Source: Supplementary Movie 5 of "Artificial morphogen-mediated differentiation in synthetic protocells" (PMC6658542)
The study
No living cells are filmed. The authors make regular arrays of membrane-free coacervate micro-droplets, formed by liquid phase separation of a polycation (PDDA) and ATP, as simple protocell models. They add negatively charged molecules (polyoxometalate clusters or the surfactant SDS) and follow what happens to droplet structure.

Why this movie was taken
It is one of the uniform-exposure tests, without a gradient. Droplets were formed in an acoustic standing wave and stick to a PEGylated glass base; they were washed in water and the sound field switched off. Then 500 µL of 40 mM SDS was added with vigorous stirring to a final 20 mM, above its critical micelle concentration (about 8 mM), so all droplets meet the same concentration. Single-panel optical microscopy in greyscale, no fluorescent label visible. The large round objects in a grid are the droplets; the paper gives a mean diameter of about 68 µm and a spacing of 110 µm for such arrays. Playback is 50 times real time; no clock or scale bar is printed, and the frame interval is not known.

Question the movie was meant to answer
Does uniform exposure to SDS change the appearance or internal structure of the droplets, when, and similarly across the array?

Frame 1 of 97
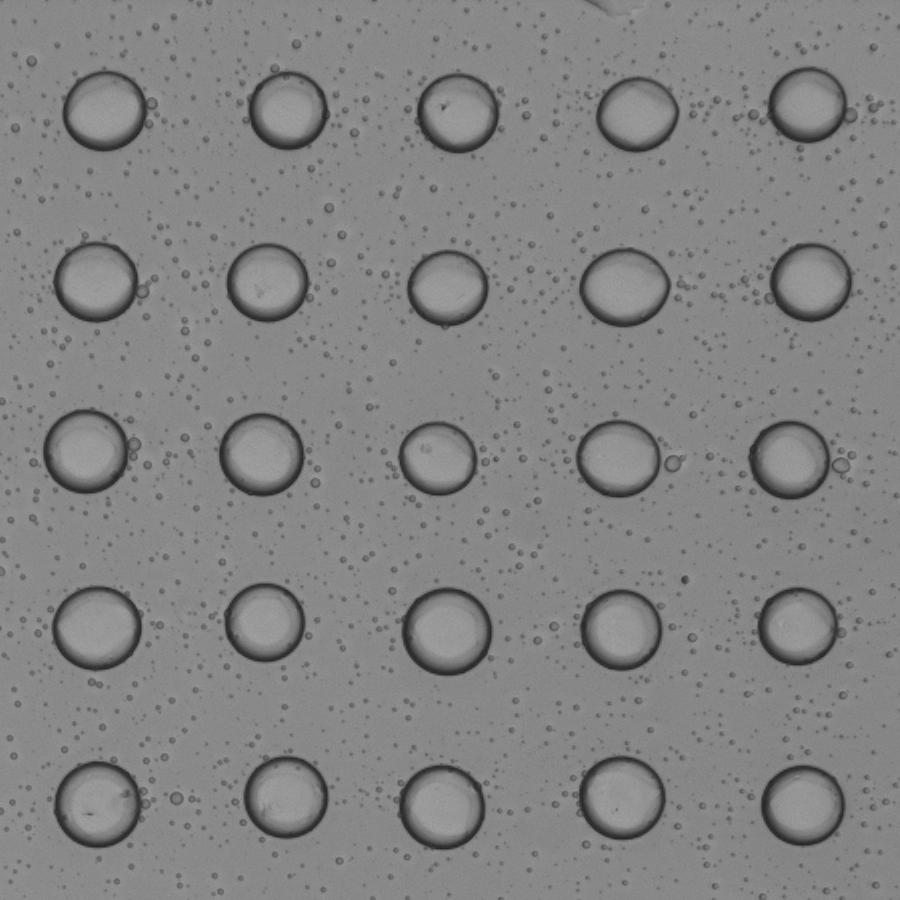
These protocells are membrane-free coacervate droplets, in which the polycation PDDA and the multivalent anion ATP attract each other, release their small counterions and separate from water as a dense, polymer-rich liquid. With no lipid bilayer, each droplet is held together only by this charge pairing and bounded by interfacial tension, so solutes can enter directly. The experiment probes that openness: dodecyl sulfate is anionic and can compete with ATP for PDDA, and at 20 mM, above its critical micelle concentration, it also arrives as highly charged micelles that could bind the polymer cooperatively.

At this moment the droplets look like intact, single-phase liquid. All 25 have a clear, nearly featureless interior with no vacuoles or shell; the dark rim is mostly refraction at the curved edge of a denser phase. Most outlines are round, as interfacial tension demands, while a few are drawn to a point on one side, probably pinned to the glass or recently fused with a neighbour. The many small droplets between them are probably coacervate that the sound field did not gather into the nodes. A few specks mark individual droplets. Either SDS has not yet arrived, or it has not yet visibly restructured them; one frame cannot tell.

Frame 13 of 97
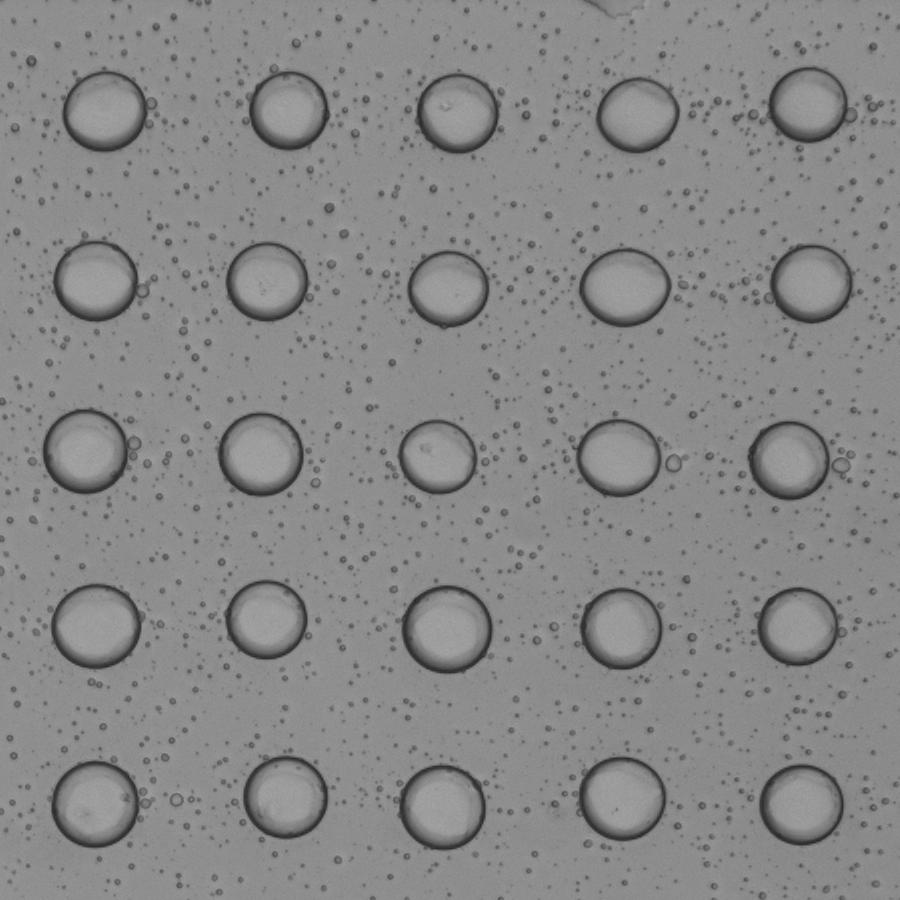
The droplets still hold together as a single, clear PDDA/ATP liquid, with no vacuoles, shell or shrinkage in any of the 25. If SDS has now reached them, its binding to PDDA has not yet reorganised the interiors visibly.

What did happen looks like a brief mechanical disturbance. Around frame 9 the view blurs and then recovers, and afterwards a few droplets, such as the second in the fourth row, sit very slightly off their earlier positions. Dark specks on the third droplet of the top row and the lower-left droplet have shifted or faded. This is probably the stirred SDS addition: the flow nudges the droplets while adhesion to the PEGylated glass keeps the array in place.

The small droplets between them now look darker. Their high surface-to-volume ratio would let SDS affect them first, but the refocusing, which also thinned the large droplets' rims, could explain this equally well.

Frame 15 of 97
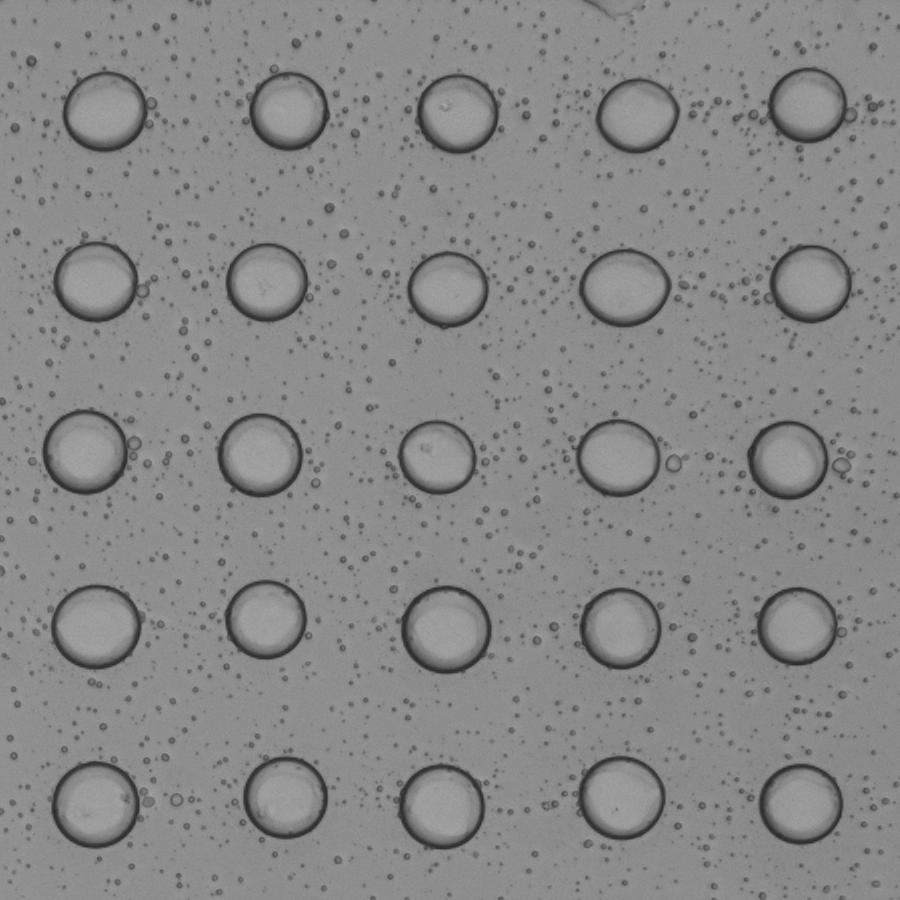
The 25 large droplets still behave as one homogeneous PDDA/ATP liquid. None has gained a vacuole, a shell or a cloudy interior, and their sizes and their few pointed outlines are unchanged. If dodecyl sulfate is already exchanging with ATP on the polymer, the exchange has not gone far enough to separate a new phase that can be seen.

The one local change that persists is in a small satellite beside the lower-left droplet. It goes from a clear, ring-edged droplet to a greyer, filled one and stays that way. A small droplet could be penetrated by SDS sooner, so this may be an early PDDA/SDS complex, but spreading on the glass or overlap with drifting material would look similar. Most other satellites keep their clear centres, which argues against reading it as a general response. Between the third and fourth droplets of the bottom row, a faint blur gives way to small, sharper droplets, probably loose coacervate settling after the stirring.

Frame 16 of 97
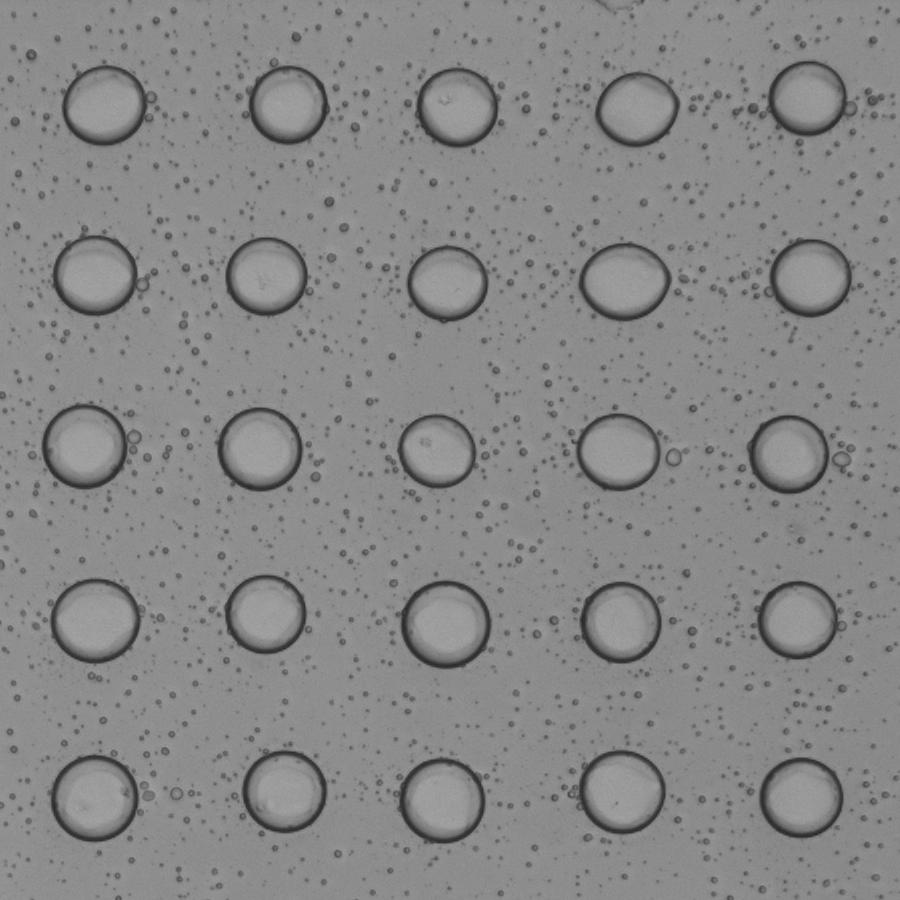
The large PDDA/ATP droplets are still one clear liquid phase, with no vacuoles, shell or clouding in any of the 25. The array moves as a unit, with large droplets and satellites keeping their spacing, so the whole sample has shifted in view and the droplets have not crawled or swollen.

The satellites may be starting to respond. One at the lower right of the second droplet in the third row, and another to the right of the second droplet in the second row, lose their clear centres and look greyer and filled, as the lower-left satellite did earlier. SDS penetrating small droplets first and forming a denser PDDA/dodecyl sulfate complex would explain this. A slight change of focus could too, although nearby ring-like satellites stay clear.

Flow or settling is probably still moving loose material: the small droplets between the third and fourth droplets of the bottom row now lie against the fourth, and a faint body below the last droplet of the third row has drifted.

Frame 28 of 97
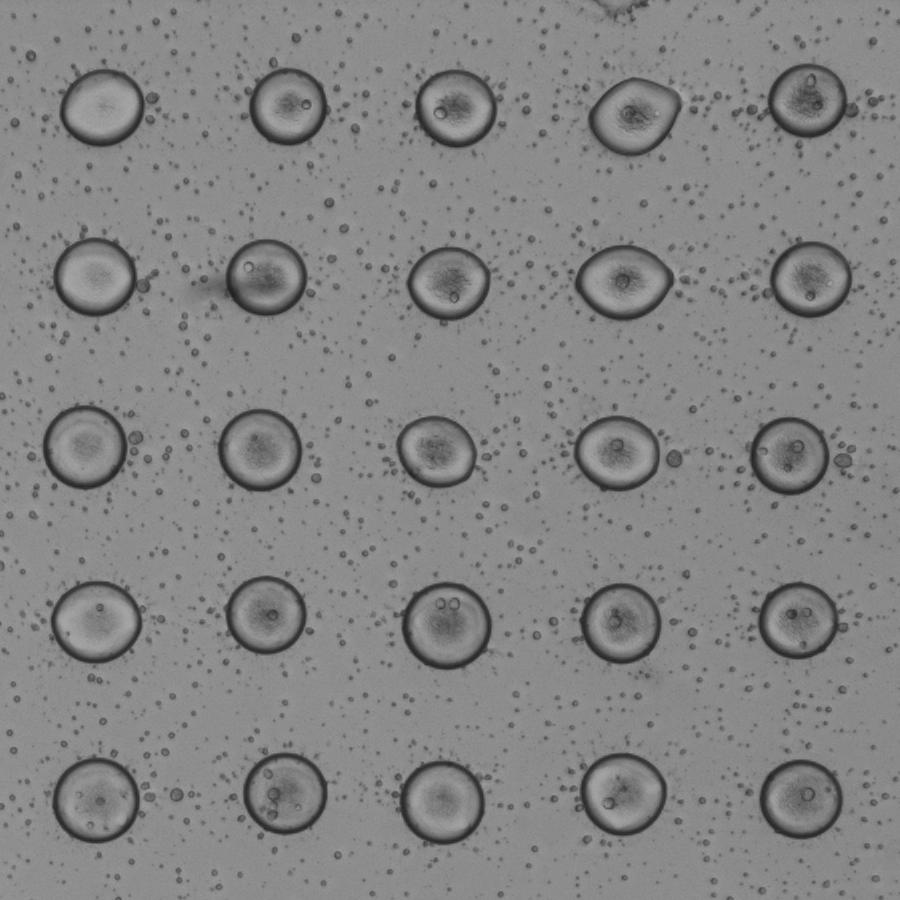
The large droplets stop being a single clear liquid and begin to separate internally. From about frames 20 to 22, droplets in the upper and right part of the array develop grainy, dark centres and small round inclusions, which then enlarge and multiply. By frame 28 most of the 25 show this, while the upper two in the left column remain nearly clear. Most droplets narrow by only about 1 percent, so the array is reorganising rather than dissolving. The exception is the fourth of the top row, which bulges to about 5 percent wider and gains sharper corners.

Dodecyl sulfate has probably displaced enough ATP from PDDA to make the original coacervate unstable. The graininess would be fine PDDA/dodecyl sulfate complex or tiny droplets, and the clear-centred inclusions probably water-rich vacuoles. The dark centre need not mean a core, because a thin layer on the droplet's top or base could look similar.

The ring-like satellite beside the fourth droplet of the third row filled in by frame 20, before its large neighbour changed, and others followed. This now favours a general size-dependent response. Satellites close to the large droplets also creep outward, by 1 to 2 percent of a droplet diameter, while distant ones barely move. Something is therefore driving material away from the droplets, probably a flow or solute gradient set up by the exchange. The lagging left column suggests SDS arrival was not perfectly simultaneous.

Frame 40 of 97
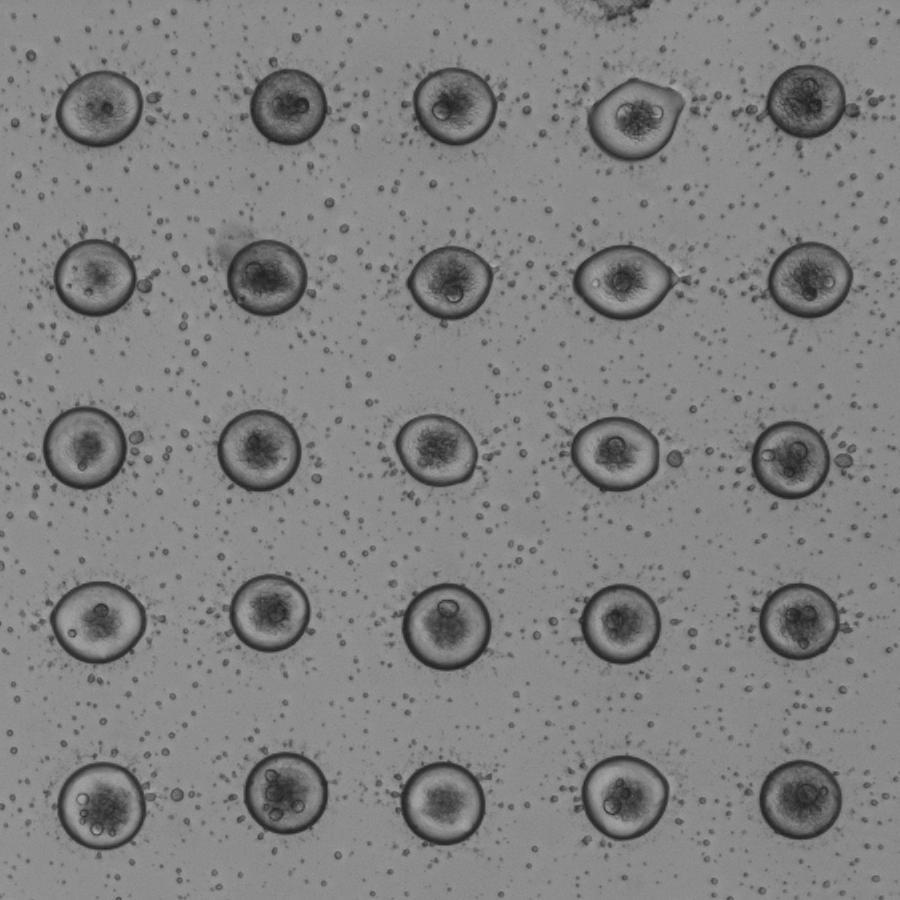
The phase separation has now spread to every large droplet, including the two upper left ones that lagged. They gained a faint grainy centre between about frames 29 and 34 and a dark one by frame 40, so the array differs in timing more than in type of response. In most droplets the fine haze has coarsened into a dark, branched-looking mass ringed by clearer coacervate. Dodecyl sulfate probably keeps replacing ATP on PDDA, and the resulting complex aggregates. Whether that mass fills the core or lies on the base is still unresolved.

The inclusions behave as fluid. In the third droplet of the fourth row, two touching inclusions fuse around frame 36 into a flattened body that then rounds up. This supports water-rich vacuoles, with their slow rounding suggesting viscous surroundings.

Most diameters barely change, but a few outlines distort, such as the fourth droplet of the top row, which bulges further. Fine material thickens around many edges while the nearest satellites keep creeping outward. Complex forming at the interface from escaping PDDA could explain the new material, and an outward flow or solute gradient the creep; swelling against pinned contacts could explain the distorted outlines. Drifting material partly overlaps the second droplet of the second row, making its darkening less certain.

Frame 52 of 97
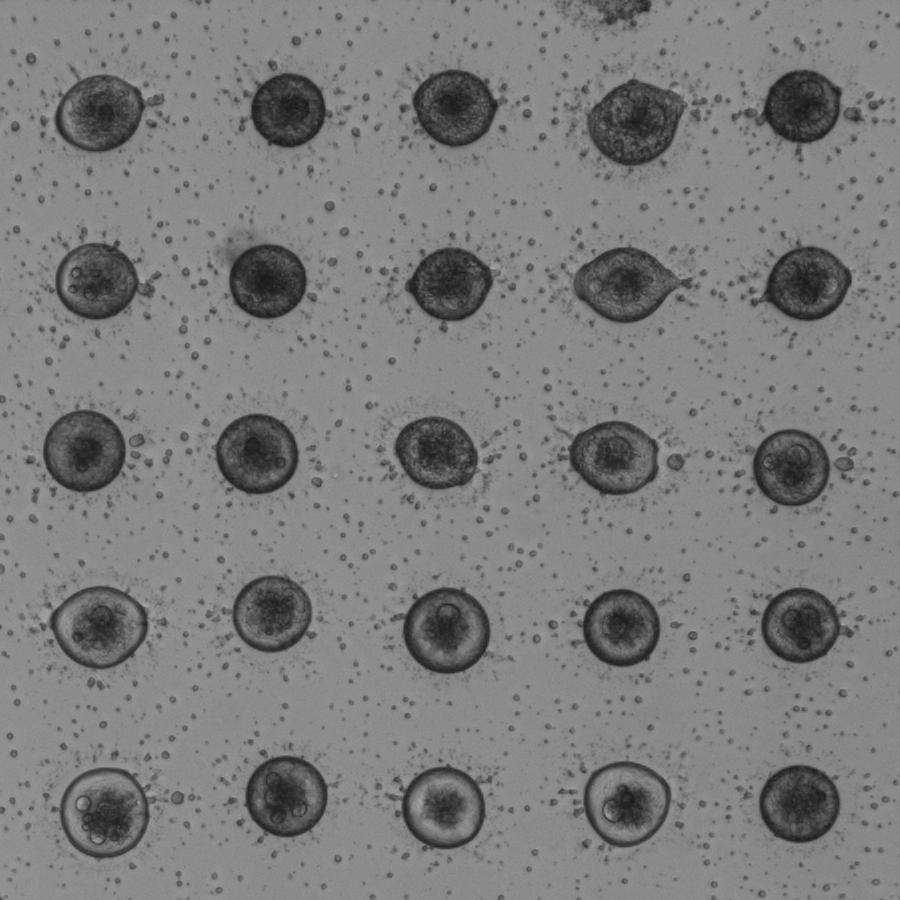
The PDDA/ATP droplets enter a second stage: the clear coacervate that had ringed the central mass now turns grainy too. The second droplets of the top two rows have darkened to the rim by about frame 46. The fourth droplets of those rows stay clear-edged until about frame 48, then fill with coarse, mesh-like texture by frame 52. Dodecyl sulfate probably keeps replacing ATP until little of the original liquid remains there. A granular skin of PDDA/dodecyl sulfate complex over the surface would look the same as a filled interior, and either could hide the inclusions now lost from view.

Most droplets contract slightly as this happens, by about 1 to 3 percent in width, while the fringe of fine particles around them grows. That suggests loss of water, ATP or some polymer as the charges pair more tightly, although a rim that scatters differently could mimic part of so small a change. The bulging fourth droplet of the top row widens instead, and pointed outlines persist. Much of the bottom row keeps a clear periphery and visible vacuoles, although its last droplet is already filled. Several droplets in the left column, late at first, have darkened substantially, so a fixed delay from that side does not explain progress. Local SDS supply and droplet size probably both contribute.

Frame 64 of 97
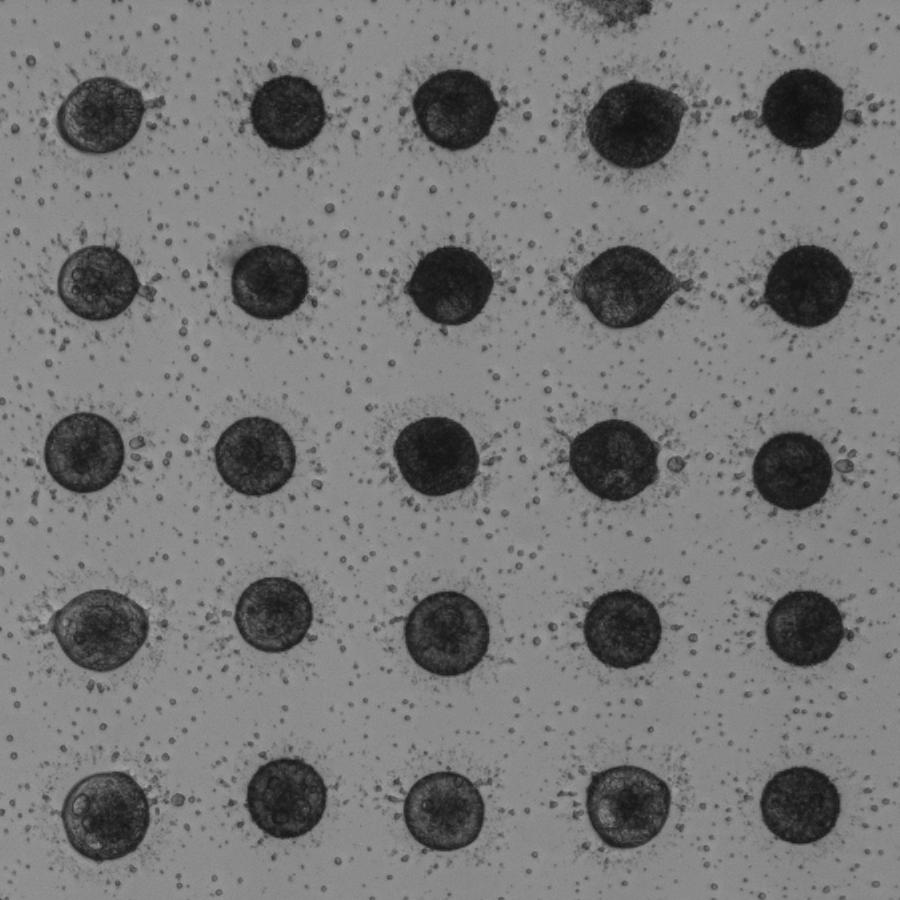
The droplets move into a third stage: many of those in the right half of the array go from grainy to nearly opaque, most within about five to ten frames. The fourth droplet of the top row blackens from about frame 54, its bright mesh gaps disappearing. The fifth of that row is black by frame 58, the third of the third row by about frame 60, and several neighbours by frames 60 to 64. PDDA/dodecyl sulfate complex is probably forming many fine scattering interfaces, inside or as a thickening skin, since no absorbing dye is described.

The blackening droplets also expand. The third and fourth of the third row become rounder and about 5 to 7 percent wider, and the fifth of the top row about 9 percent, while those still grainy stay contracted. This suggests that contraction gives way to water uptake or outward spreading as the complex forms.

Much of the bottom row has now lost its clear periphery, though vacuole-like inclusions remain in some droplets. The second droplet of the top row filled early yet stays translucent, and the one below it shows lighter patches again, so an early-filled rim does not guarantee early opacity. The response is shared, but its pace and present extent vary.

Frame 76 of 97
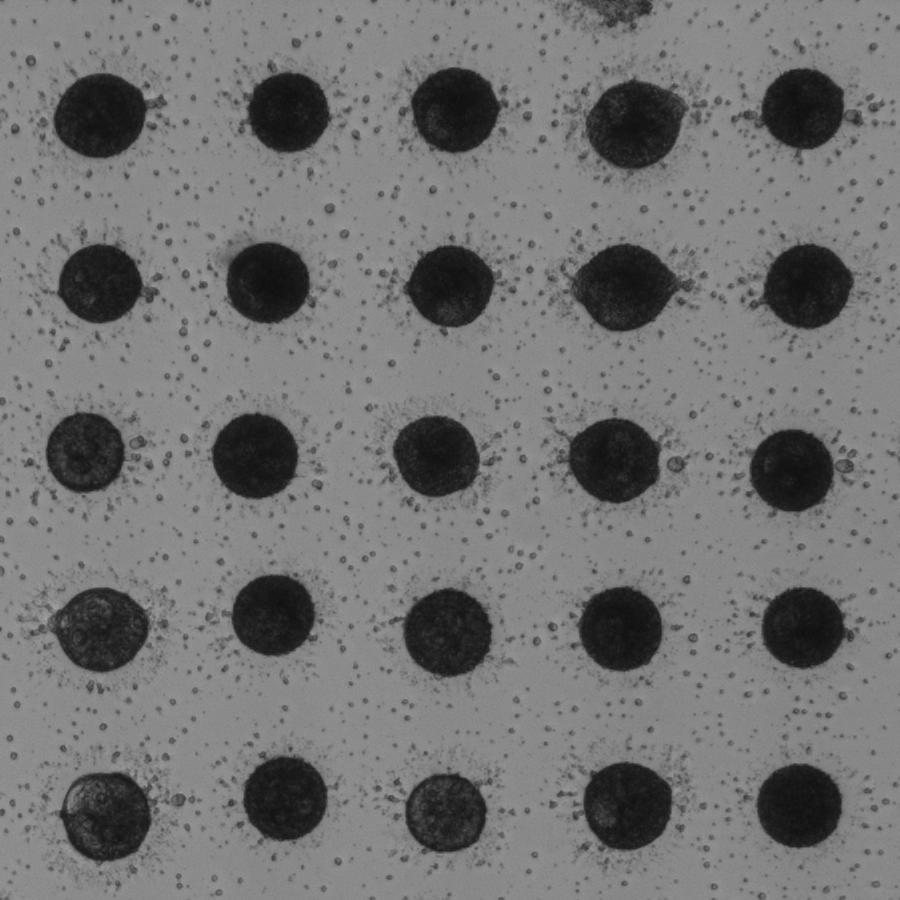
The blackening stage now crosses into the left half of the array. The last droplet of the bottom row and the second of the second row turn nearly opaque by about frame 68, the upper-left one by frame 72, and the fourth of the bottom row by about frame 74. As they darken, these droplets also widen by roughly 5 to 10 percent. Droplets that blackened earlier, such as the fifth of the top row, hold their size, and the still-translucent third of the bottom row does not widen. Expansion therefore seems tied to the transition itself. Probably PDDA/dodecyl sulfate complex forms a fine, light-scattering structure that takes in water, though flattening on the glass would look similar from above.

The second droplet of the top row has now blackened too, so its translucency was a delay and not a different outcome. The third to fifth droplets of the left column still lag, with texture or inclusions visible, so the array is not yet uniform. These laggards are mostly among those that turned grainy late, so droplets tend to keep their place in the order.

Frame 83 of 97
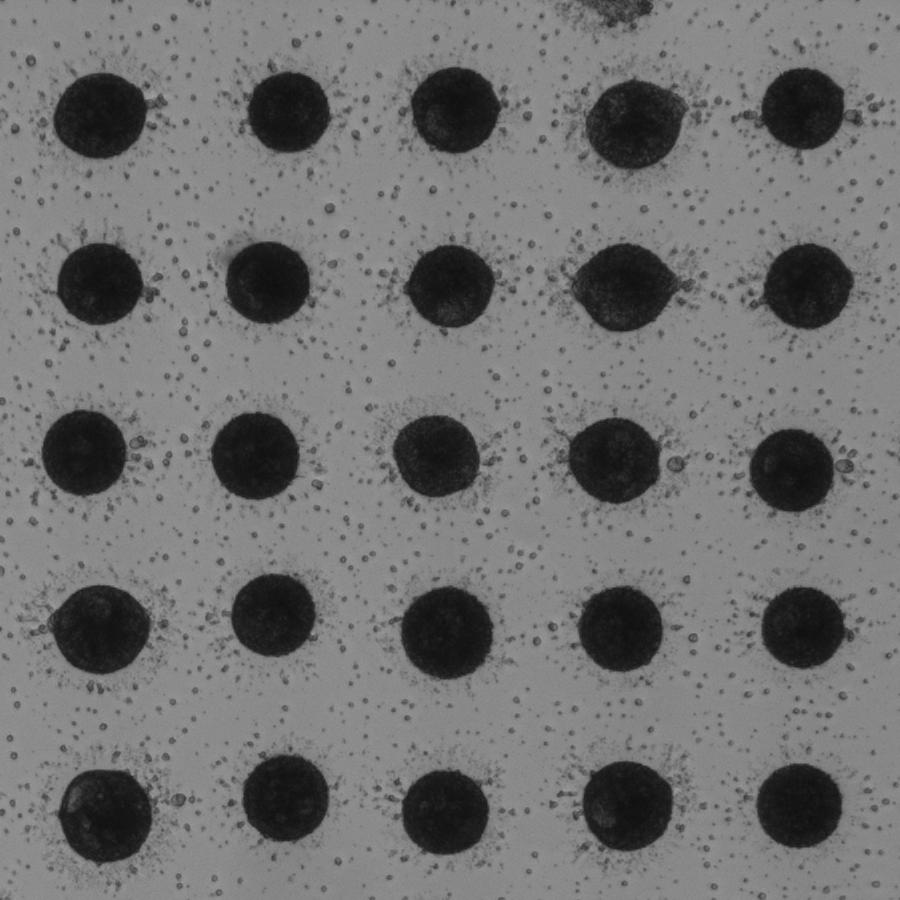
The last lagging droplets now pass the opacity transition, so all 25 end up dark despite their very different delays. The third droplet of the fourth row darkens by about frame 78, the third of the left column by frame 79, and the third of the bottom row and the two lower-left droplets by about frame 81.

Each switch takes only a few frames after a long grainy phase. That suggests a threshold, perhaps cooperative dodecyl sulfate binding to PDDA that converts the remaining coacervate into a fine, scattering complex.

The third droplet of the bottom row, which had stayed translucent without widening, now darkens and widens by roughly 7 percent. The third of the left column widens by a similar amount, while long-dark droplets change little. This strengthens the link between expansion and transition, but cannot separate water uptake from flattening.

The lower-left droplet keeps a paler crescent at one edge, probably a remaining vacuole or thinner region, so opacity is shared but internal structure is not identical.

